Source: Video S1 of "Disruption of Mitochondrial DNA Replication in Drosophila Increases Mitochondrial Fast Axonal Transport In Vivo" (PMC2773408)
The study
The authors use mutations in the two subunits of the mitochondrial DNA polymerase (pol γ) in Drosophila larvae, and test what impaired mitochondrial DNA replication does to mitochondria in muscle and nerve and to transport along axons.

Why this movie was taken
It is the control recording, with UAS-mitoGFP driven by D42-Gal4 in a wildtype background. GFP carries a mitochondrial import sequence, so bright signal (shown in greyscale) marks mitochondria, mainly in motor neurons. An intact crawling-stage third-instar larva was anaesthetised with chloroform and imaged on a swept-field confocal microscope, in a single plane of one of the most medial segmental nerves, close to the ventral nerve cord. Single panel; the methods say axons are turned to lie horizontally, but which end faces the cell bodies is not stated. One image every 2 s at 25°C, played at 15X; the clock reads 156 sec at the end. The movie opens with a title card. No scale bar is shown.

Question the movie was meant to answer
How do mitochondria behave along the axons of a control larva, including whether, in which direction and how fast any of them move?

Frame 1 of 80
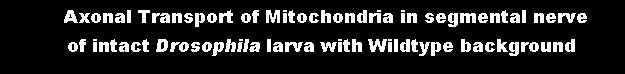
The system is the motor axon of a living Drosophila larva, bundled with others in a segmental nerve that runs from the ventral nerve cord to the body-wall muscles. Each axon must supply a distant synapse from a cell body in the cord, and its mitochondria provide ATP and buffer calcium along the way. From other work, axonal microtubules point their plus ends away from the cell body; kinesin-1, coupled through Milton and Miro, carries mitochondria outward, and dynein carries them back. Many mitochondria sit still for long periods, probably docked where demand is high, while others run, pause or reverse.

D42-Gal4 drives mitoGFP mainly in motor neurons, so signal reports where mitochondria are, not their membrane potential or mtDNA content. This wildtype nerve has intact pol γ, the polymerase that copies mtDNA, and so sets the baseline against which the mutants can be judged: how many mitochondria move, which way and how fast. Because the orientation of the cell bodies is not given, direction alone will not identify outward or return traffic.

This frame is only the title card, naming the nerve and wildtype background; no axon or mitochondrion is visible, so the nerve's state cannot yet be judged.

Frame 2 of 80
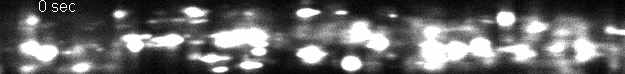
The motor axons of this control nerve are well stocked with mitochondria along the whole stretch in view, as expected if cell bodies in the cord have been exporting them throughout larval growth. MitoGFP marks organelles of uneven size: small spots and short rods, several of them stretched along the nerve, and much larger bright masses separated by sparser stretches. The lengthwise rods fit mitochondria lying parallel to axonal microtubules inside narrow axons.

The large masses are probably several mitochondria, either gathered within one axon or lying side by side in neighbouring axons; with the signal saturated, their members cannot be counted, and the diffuse haze is probably mitochondria outside the focal plane. Such clusters may include docked organelles, but a single time point cannot separate parked from moving ones. This 0 s image is therefore the starting map: the small isolated mitochondria in the sparser stretches should reveal transport most clearly.

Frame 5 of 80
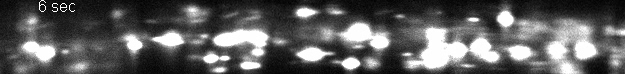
Small mitochondria are already travelling in both directions through this nerve, while the large clusters stay put. In the sparser stretch mid-nerve, two small mitochondria advance toward the right-hand end at different rates: the quicker covers roughly one to two of its own lengths in 6 s in even steps, the other about half that. A third, beside a large stationary round body, moves away from it toward the left-hand end. Steady progress over successive images fits motor-driven runs along microtubules better than random jitter. Opposite directions, with microtubules uniformly polarised, probably mean kinesin-1 drives one set and dynein the other, but which is which remains open.

The immobility of the large masses over 6 s fits docked or crowded mitochondria, though a longer record is needed. Several bodies dim, round up or appear to split together, probably from a slight focal shift, so these are not evidence of fission or loss.

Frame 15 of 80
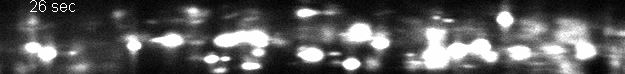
Mitochondria in these axons switch between running and parked states, so "stationary" can be a temporary condition. In the upper part of the nerve, the rod that had drawn away from the large round body by 6 s holds still until about 20 s, then runs on toward the left-hand end. Meanwhile a smaller mitochondrion advances steadily toward the right-hand end, and by 26 s the two nearly meet. Between 22 and 26 s the rod travels almost three times as fast as the other's average. Its restart in the same direction probably reflects release of a temporary anchor or a shift in the balance of attached motors, though neither is visible.

The reverse also occurs: a small mitochondrion beside the left-hand cluster moves right until about 12 s, then stops. Another, between two large bodies in the left third of the nerve, travels left and disappears into the left one's glare; overlap cannot be distinguished from joining it or passing beside it. The large masses remain in place for 26 s, strengthening the case that they are docked or crowded.

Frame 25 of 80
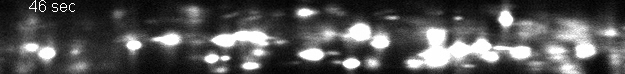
Two mitochondria moving in opposite directions along the upper nerve meet, pass and separate without lasting fusion. They overlap in one spot at 28 s, still touch at 30 s and are apart by 32 s, and each continues on its earlier course: the rod still runs toward the left-hand end about two and a half times as fast as the small one moves right. That continuity favours passing over collision and reversal, perhaps on separate microtubules or in neighbouring axons. Both slow and stop at about 42 s, with little further movement by 46 s. Motor detachment or docking could cause these pauses, but their shared timing may be chance.

Near the right-hand cluster, a slender mitochondrion probably arrives leftward: it bridges two parked bodies at 28 s, spans the next gap at 36-38 s and has drawn off to the far side of it at 40 s. A similar strand spans that gap again from 42 to 46 s. This could be the same organelle shifting back or a second one; glare hides whether it joins either body. At the far right, a compact mitochondrion probably enters leftward by 42 s, then pauses. The big masses remain parked.

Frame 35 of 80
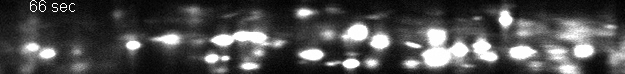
Paused mitochondria restart in their earlier directions, so those stops were interruptions within a run. In the upper nerve, the left-going rod creeps on from 46 s to about 54 s and then stalls, while its rightward counterpart waits until about 56 s before moving again. Their separate restarts weaken the idea of a shared cause and suggest that each organelle's own motors or anchors set its pauses.

A compact mitochondrion emerges leftward from the large cluster right of mid-nerve by 50 s, stands clear at 52 s and overlaps a parked body at 56 s. It is probably the rod that appears beyond a second parked body by 66 s, since one steady speed links these positions; parked organelles would then not block traffic.

The slender strand near the right-hand cluster draws away from the body on its left and lies against the one on its right by 56 s, merges with that one by 60 s, and a tip shows on its far side at 66 s. It has therefore probably gone right, opposite to the earlier arrival. The rod left of the cluster at 64-66 s is then more likely a different organelle. The big masses stay docked.

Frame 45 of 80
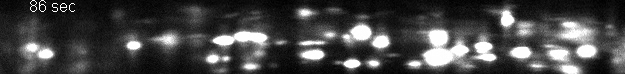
A single mitochondrion makes a long, nearly uninterrupted run leftward past several parked ones, strengthening the idea that docked organelles do not block the track. The rod left of the right-hand cluster overlaps one large body at 70-72 s, probably reappears just beneath the next round mass at 76 s, and stands clear beyond it at 80 s, covering roughly its own length every 2 s. It slows after 82 s. The even pace suggests continuously engaged motors, with the organelle slipping past in the same or a neighbouring axon.

The fastest run goes the other way. In the left third of the nerve, a dim, slender mitochondrion streaks right from the edge of view at about 70 s without a visible stop through 86 s, at least as fast as the rod. High speed therefore does not belong to one direction, although other leftward runs here do outpace the rightward creepers.

A small, dim mitochondrion creeps right through the lower nerve at about a third of the rod's speed. Another rightward one probably leaves a small mass and meets the rod at about 82 s; the long strand at 86 s may be both overlapping, so fusion or stretching cannot be inferred. Lower down, the compact left-goer pauses between about 70 and 76 s, then resumes.

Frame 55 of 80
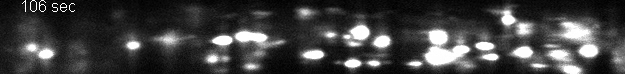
The long strand probably was two mitochondria, as suspected: it shifts slightly right between 86 and 92 s, stalls, and by 98-100 s is replaced by two shorter rods on either side of its former position. One continues left toward the parked left-hand cluster; the other goes right and slips beneath a large round mass. Both separate quickly between 96 and 100 s, then slow. The shared rightward drift before separation hints that the pair was briefly linked, perhaps tethered or transiently fused while opposing motors pulled. One long mitochondrion dividing would look much the same, and a matrix marker cannot show whether the membranes were continuous.

By 106 s the left-going rod overlaps a small mitochondrion beside the cluster, so that new strand need not be one organelle either. The fast, dim right-goer in the upper left of the nerve pauses from about 93 to 100 s, then dashes on and stops again by 106 s, short of a bright parked body.

The rightward creeper in the lower nerve stalls from about 90 s. A second mitochondrion emerges leftward from the large cluster at 96 s and overlaps it by 98-100 s; their combined signal then shifts left, so the creeper probably slipped back as the other passed. The large masses remain parked.

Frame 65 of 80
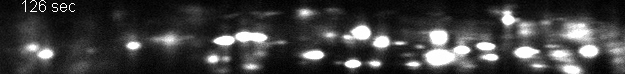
Mitochondria keep running both ways past parked ones, each with its own pauses. The right-going member of the separated pair barely advances beneath the round mass until 112 s, then speeds up, overlaps the next parked body and emerges beyond it by 126 s. Its partner disappears into the left-cluster glare by 110 s, leaving the small mitochondrion it had overlapped nearly motionless; that "strand" was indeed two organelles. A small signal moving left beyond the cluster at 114-116 s is probably the partner, so it too seems to have passed the parked mass. The dim fast runner at the upper left stays halted until about 124 s, then sets off right again.

Farther right, a compact mitochondrion probably travels left past three parked bodies: signal appears beyond the last at 110 s, stands clear between the other two at 122 s and reaches the nearest by 126 s. It moves about one and a half times as fast as the resumed rightward run. Another small one appears left of the right-hand cluster by 110 s, then nearly stalls.

In the lower nerve the dim creeper advances right again after its brief setback. The large masses remain docked.

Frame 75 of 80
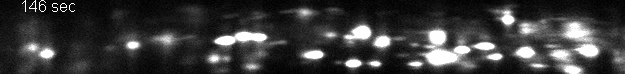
Moving mitochondria halt, meet and pass one another without obvious lasting fusion. Along the upper edge of the nerve, the slender mitochondrion that had paused for some 18 s runs right again, reaches a bright parked body by about 132 s and remains against it through 146 s. Since its last halt was temporary, this one may be too; overlapping signal cannot show fusion.

In the upper right, a mitochondrion creeping left and another that comes out from beside the bright round body moving right overlap at about 132-134 s and then draw apart, a second head-on passage like that of the upper pair.

Mid-nerve, the right-going member of the former pair advances until 130 s, nearly stops until 138 s, then overlaps the small mitochondrion ahead in one spot at 140 s. By 146 s there are two again: one has moved right to the large mass and one remains near the small one's earlier place, so they probably passed. A dim left-goer emerges from the same mass at about 136 s. Farther right, a mitochondrion slips left past parked bodies, standing clear between two of them at 138 s.

In the left part of the nerve, a dim mitochondrion creeps right, stalls from about 136 to 142 s, then moves on. The largest masses stay docked.

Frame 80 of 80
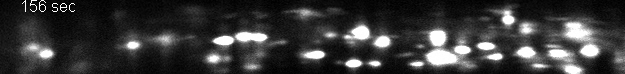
Mitochondria keep trafficking in both directions to the end of the recording, most of them passing close to parked ones. Near the right-hand end, a tail of signal projects leftward from one parked body until 150 s. By 152 s it is gone, and the next body to the left is longer and brighter, so a small mitochondrion probably paused there, then hopped across. Whether it fused or merely overlaps cannot be told from a matrix marker. Mid-nerve, a small mitochondrion, probably the former pair's right-going member, threads between the round body and the large mass at about 150 s and appears beyond them at 152 s, while the small one it met stays behind. In the upper right, the right-goer that has passed its leftward partner keeps advancing.

The dim creeper on the left advances slowly until it overlaps a parked body. At the upper edge, the slender mitochondrion has now stayed about 24 s. That is only slightly longer than its previous halt, which ended in a new run, so docking and a pause remain equally possible.

The largest masses have not moved along the axons in 156 s. Control axons thus combine a large stationary pool with a smaller, bidirectional, stop-and-go mobile one; which direction is outward remains unknown.

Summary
Motor neurons supply distant axons and synapses with mitochondria made largely near the cell body. From other work, kinesin-1, through Miro and Milton, carries them outward and dynein carries them back [PMC7186335]. In this control nerve, the brightest mitoGFP-marked mitochondria, including the largest clusters, stayed put for all 156 s, while smaller ones, many of them dim, moved both ways by stop-and-go runs, roughly ten or more in each direction. A rod ran left by 6 s, paused until about 20 s, ran on, passed a right-going mitochondrion at 28-32 s, paused near 42 s and resumed its direction. Another ran left past several parked bodies between 66 and 82 s, covering about its own length every 2 s. The fastest run was rightward: a dim, slender mitochondrion crossed about the left third of the nerve between 70 and 92 s, paused, dashed on, halted again from 106 to 124 s, then stopped against a parked body at about 132 s to the end. A long strand gave way to two oppositely moving rods at 96-100 s. Traffic was still running at 156 s. Motors and anchors are inferred. The steady loss of nearly half the signal is probably bleaching, and early rounding of bodies a focal shift, so neither shows loss of mitochondria.

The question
Partly answered. Control mitochondria form a large stationary pool and a smaller mobile one moving both ways with pauses and restarts. The clearest evidence is the pause, crossing and restart of the upper-nerve pair (frames 2-35), the long leftward run (frames 35-43), the fast rightward run with two halts (frames 37-68) and the unmoved masses (frames 2 to 80 compared). Relative speed is readable: about one organelle length per 2 s in fast runs, and roughly a third of that or less in slow ones. Fast motion is somewhat commoner leftward, but the fastest single run was rightward, so speed does not identify direction of transport. Absolute speed is not readable without a scale bar, and left and right cannot be assigned to outward or return transport. Glare, a single plane and overlapping axons hide some paths, so the mobile fraction is uncertain, and the effect of pol γ loss needs the mutant recordings.

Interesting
1. Paused mitochondria nearly always restarted in their earlier direction: nine clear restarts in six followed organelles, after halts of a few to about 22 s. Direction may be remembered through a stop, perhaps because one motor set stays engaged. Moderate confidence, since some identities cross glare, and a strand near the right-hand cluster and a lower-nerve creeper may have reversed. Test: track many pauses and score reversals, with kinesin-1 or dynein reduced.

2. A strand drifted right between 86 and 92 s, stalled, then was replaced by two rods moving apart; a lower-nerve creeper also seemed to be carried back when another mitochondrion met it at 98-104 s. Oppositely driven mitochondria may be briefly tethered or fused on meeting, but division of one organelle, reversal or chance overlap is possible. Low confidence. Test: photoactivate matrix GFP in one mitochondrion, watch for transfer, and repeat with Marf or Drp1 reduced.

3. Most travellers slipped past parked mitochondria, yet one halted about 18 s in one place and then at least 24 s against a parked body. In other fly larval motor axons, 27 of 35 observed fusion and fission events joined or split a stationary and a moving mitochondrion [PMC4705540], so such halts could be exchange, docking or simple pauses. The passing is fairly secure, the rest a guess. Test: label single axons, record for longer, and compare stops at parked bodies with chance, together with a content-transfer assay.

